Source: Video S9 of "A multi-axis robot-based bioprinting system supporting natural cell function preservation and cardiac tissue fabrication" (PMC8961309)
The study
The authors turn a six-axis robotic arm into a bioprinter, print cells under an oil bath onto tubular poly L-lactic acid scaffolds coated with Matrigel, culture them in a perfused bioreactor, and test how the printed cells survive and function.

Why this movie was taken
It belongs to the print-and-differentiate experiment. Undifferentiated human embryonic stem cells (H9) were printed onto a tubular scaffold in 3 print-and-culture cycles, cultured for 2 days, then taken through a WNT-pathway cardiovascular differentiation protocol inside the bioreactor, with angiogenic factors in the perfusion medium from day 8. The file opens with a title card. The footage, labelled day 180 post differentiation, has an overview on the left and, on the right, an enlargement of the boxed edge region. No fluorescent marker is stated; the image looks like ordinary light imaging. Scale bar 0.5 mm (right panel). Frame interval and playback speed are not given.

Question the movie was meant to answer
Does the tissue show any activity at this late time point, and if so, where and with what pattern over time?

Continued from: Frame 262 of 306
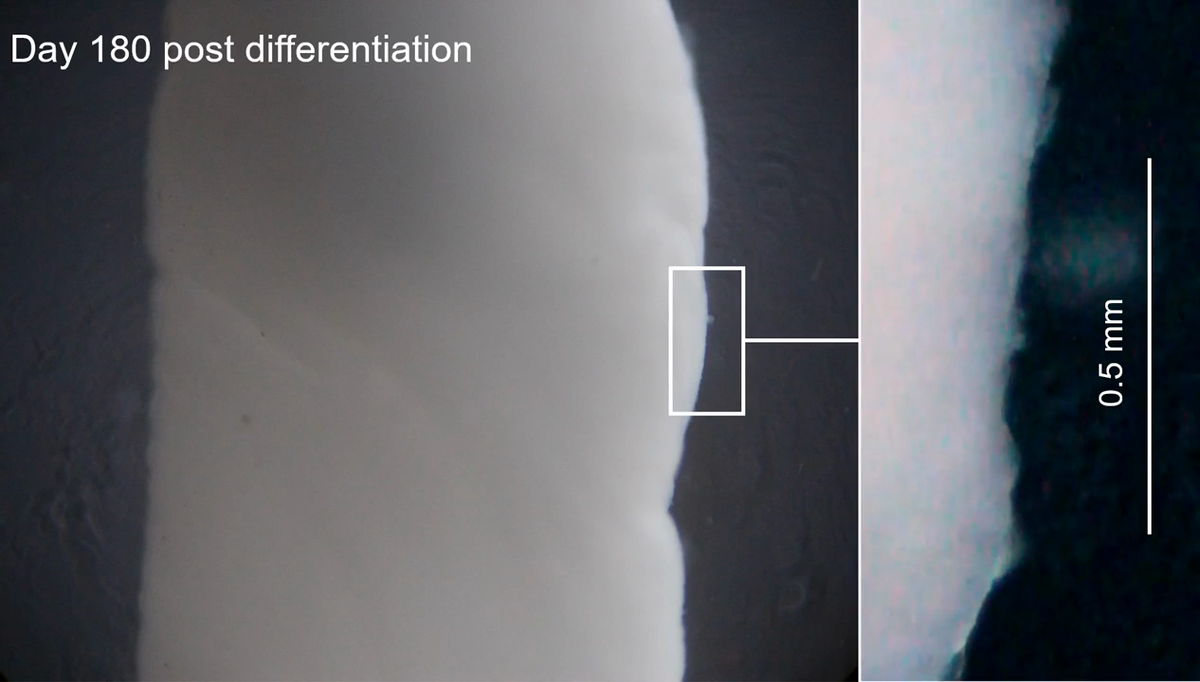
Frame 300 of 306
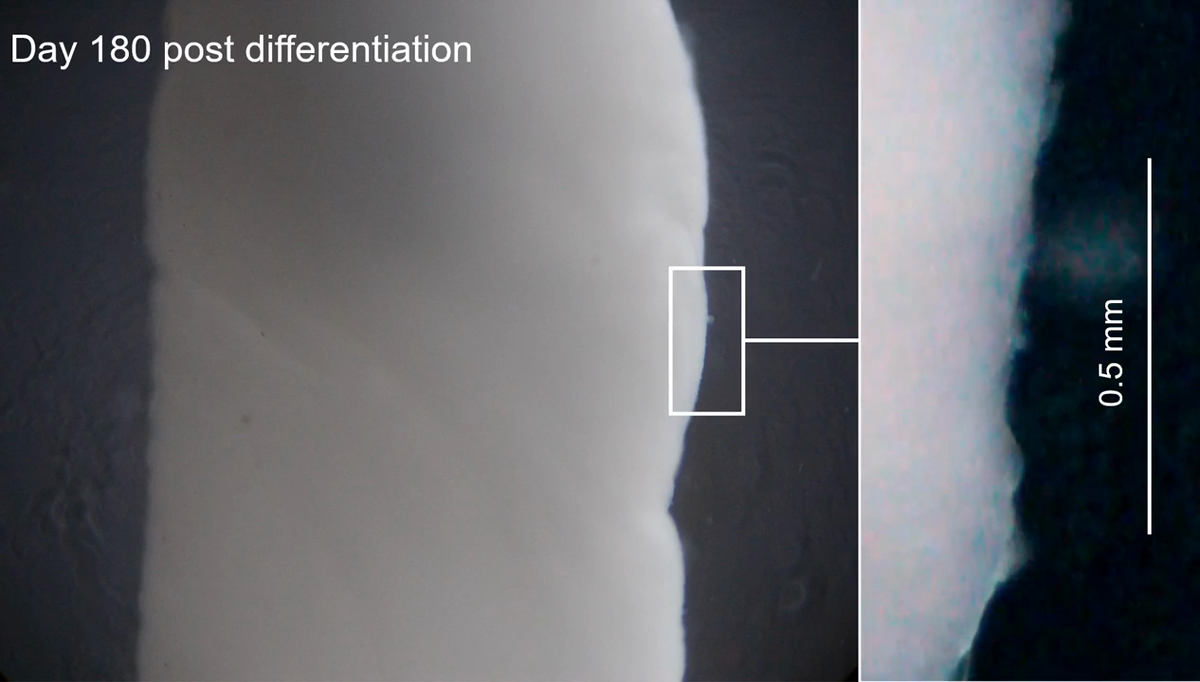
The tissue rests and then beats a fourth time. The margin lies still until about frame 294, swells outward to a peak at frames 297 to 299, and has just begun to relax at frame 300. The sharply peaked bulge is the contracted shape. The corner again moves about 9 micrometres, the tuft about 5, and the flap and corner part by 13, so the whole enlarged stretch deforms together.

This beat comes 57 frames after the last one. With the first interval of 53, the usual spacing is about 55 frames, and the long gap of 111 is almost exactly twice that. The rhythm is therefore best read as regular with one beat missing, probably because one pacemaking site keeps driving a well-coupled patch. Several independent patches would be expected to give beats of differing form.

The near-identical size of all four beats argues against fatigue or failing calcium release during the movie. The cells responsible are probably cardiomyocytes, although no marker identifies them here.

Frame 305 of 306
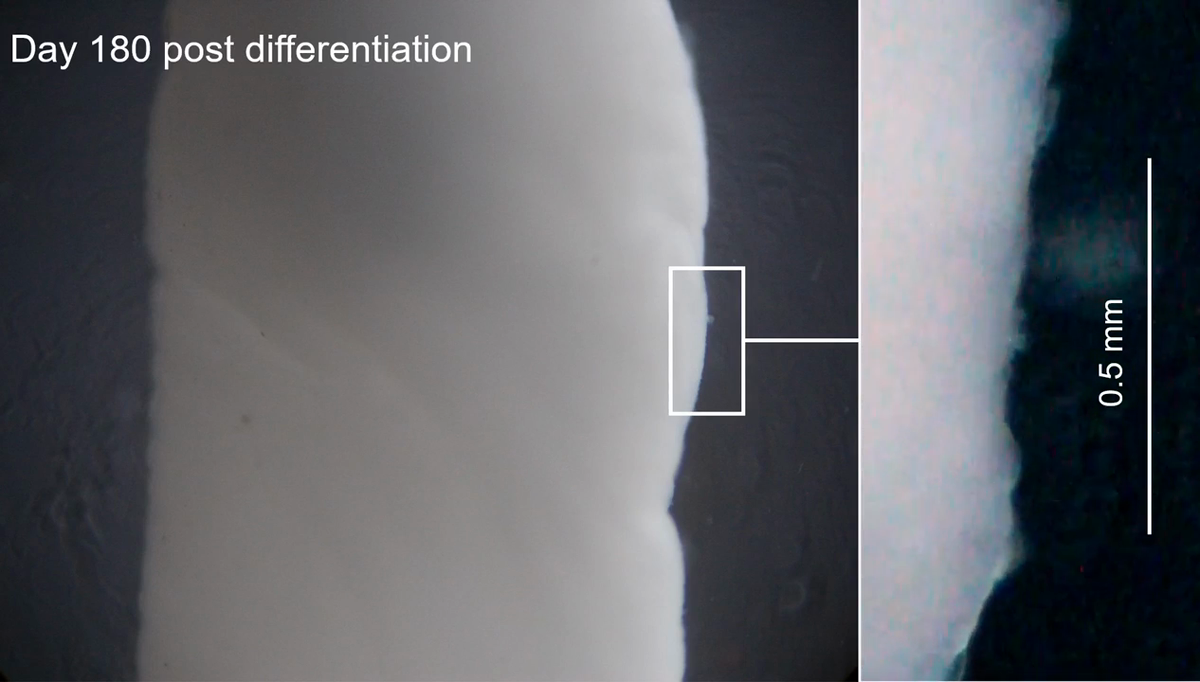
The tissue is relaxing from its fourth beat as the movie ends. Between frames 300 and 305 the lower flank falls back from about 8 to about 3.5 micrometres outside its resting line, and the separation of flap and corner closes from about 11 to 4 micrometres. The blunter corner is part of this return, as calcium is taken back up by SERCA, cross-bridges detach and stretched matrix recoils. The movie ends before rest is reached, but at this stage the earlier beats looked the same and then relaxed fully.

Overall, the enlarged edge makes four matching beats, with intervals of about 53, 111 and 57 frames. The stretch moves as one unit, with a fast swelling and a slower return, which fits coupled cardiomyocytes firing spontaneously and one missed beat. The overview is a still, so spread beyond this stretch is untested. Calcium imaging across the construct would show where beats start and whether the missing one was a failure of firing or of conduction, and troponin staining would identify the cells.

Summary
H9 stem cells printed on a Matrigel-coated polymer tube were directed toward cardiovascular fates. In other stem-cell-derived cardiomyocytes, spontaneous depolarisation admits calcium, sarcoplasmic reticulum release amplifies it, and sarcomeres shorten until SERCA clears the calcium; gap junctions spread each beat. Unlabelled imaging can show only the resulting movement.

Frames 3-16 are the title card. By frame 49 the day 180 construct is in view, opaque, continuous and about 3.4 mm wide; the overview is a still, and only the enlargement moves. Compression hides the edge until about frame 60. The margin then rests until four matching beats begin near frames 73, 126, 237 and 294. In each, the whole enlarged stretch swells outward by 5 to 10 micrometres and its flap and corner move about 13 micrometres apart. Swelling takes 3 to 4 frames; half relaxation comes about 8 frames after onset, with a slow tail. The movie ends during the fourth relaxation.

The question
Yes: the tissue contracts at day 180. The activity is seen along the whole enlarged stretch of edge, roughly 0.9 mm long, which moves together within about a frame. Spreading of its landmarks and full return exclude rigid sway, and a static background argues against camera motion. The intervals are about 53, 111 and 57 frames. The long one is almost exactly twice the mean of the others, so the rhythm is best read as regular with one beat missing. The frame interval is unknown; only if the file plays in real time at 25 to 30 frames per second would the spacing be about 2 seconds, or 30 beats per minute. The brisk rise, slower return and repetition fit cardiomyocytes rather than smooth muscle, but no marker proves cell identity. Because the overview is a still, the movie cannot say whether the rest of the construct beats.

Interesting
First, one beat is missing near frame 182, and the next comes on schedule. The pacemaking cells may have kept firing while one impulse failed to reach this wall. In the sinoatrial node, fibrosis that weakens coupling can cause exit block and long pauses (PMC4325882). I am confident of the pause, much less of its cause. The study's day 12 movie also shows brief beats at unequal intervals. Longer recordings with calcium imaging over the whole construct would separate failed firing from failed conduction.

Second, the edge stretches by about 2 percent along its length and bulges outward during each beat, where a shortening fibre lying along the edge would draw its ends together. The contracting cells may lie deeper or run around the tube, pushing softer margin out. The direction is clear, but the source is a guess, and tilting toward the lens could add to it. Sections stained for troponin T and connexin-43, with motion mapping in depth, would test it.

Third, the outer margin is scalloped, with notches about 1.7 mm apart, and a faint oblique line crosses the construct. The tissue may follow a helical scaffold seam or print path, or may have folded as it compacted. The features are clear, but their cause is not. Imaging bare scaffolds and sectioning along the line would help.

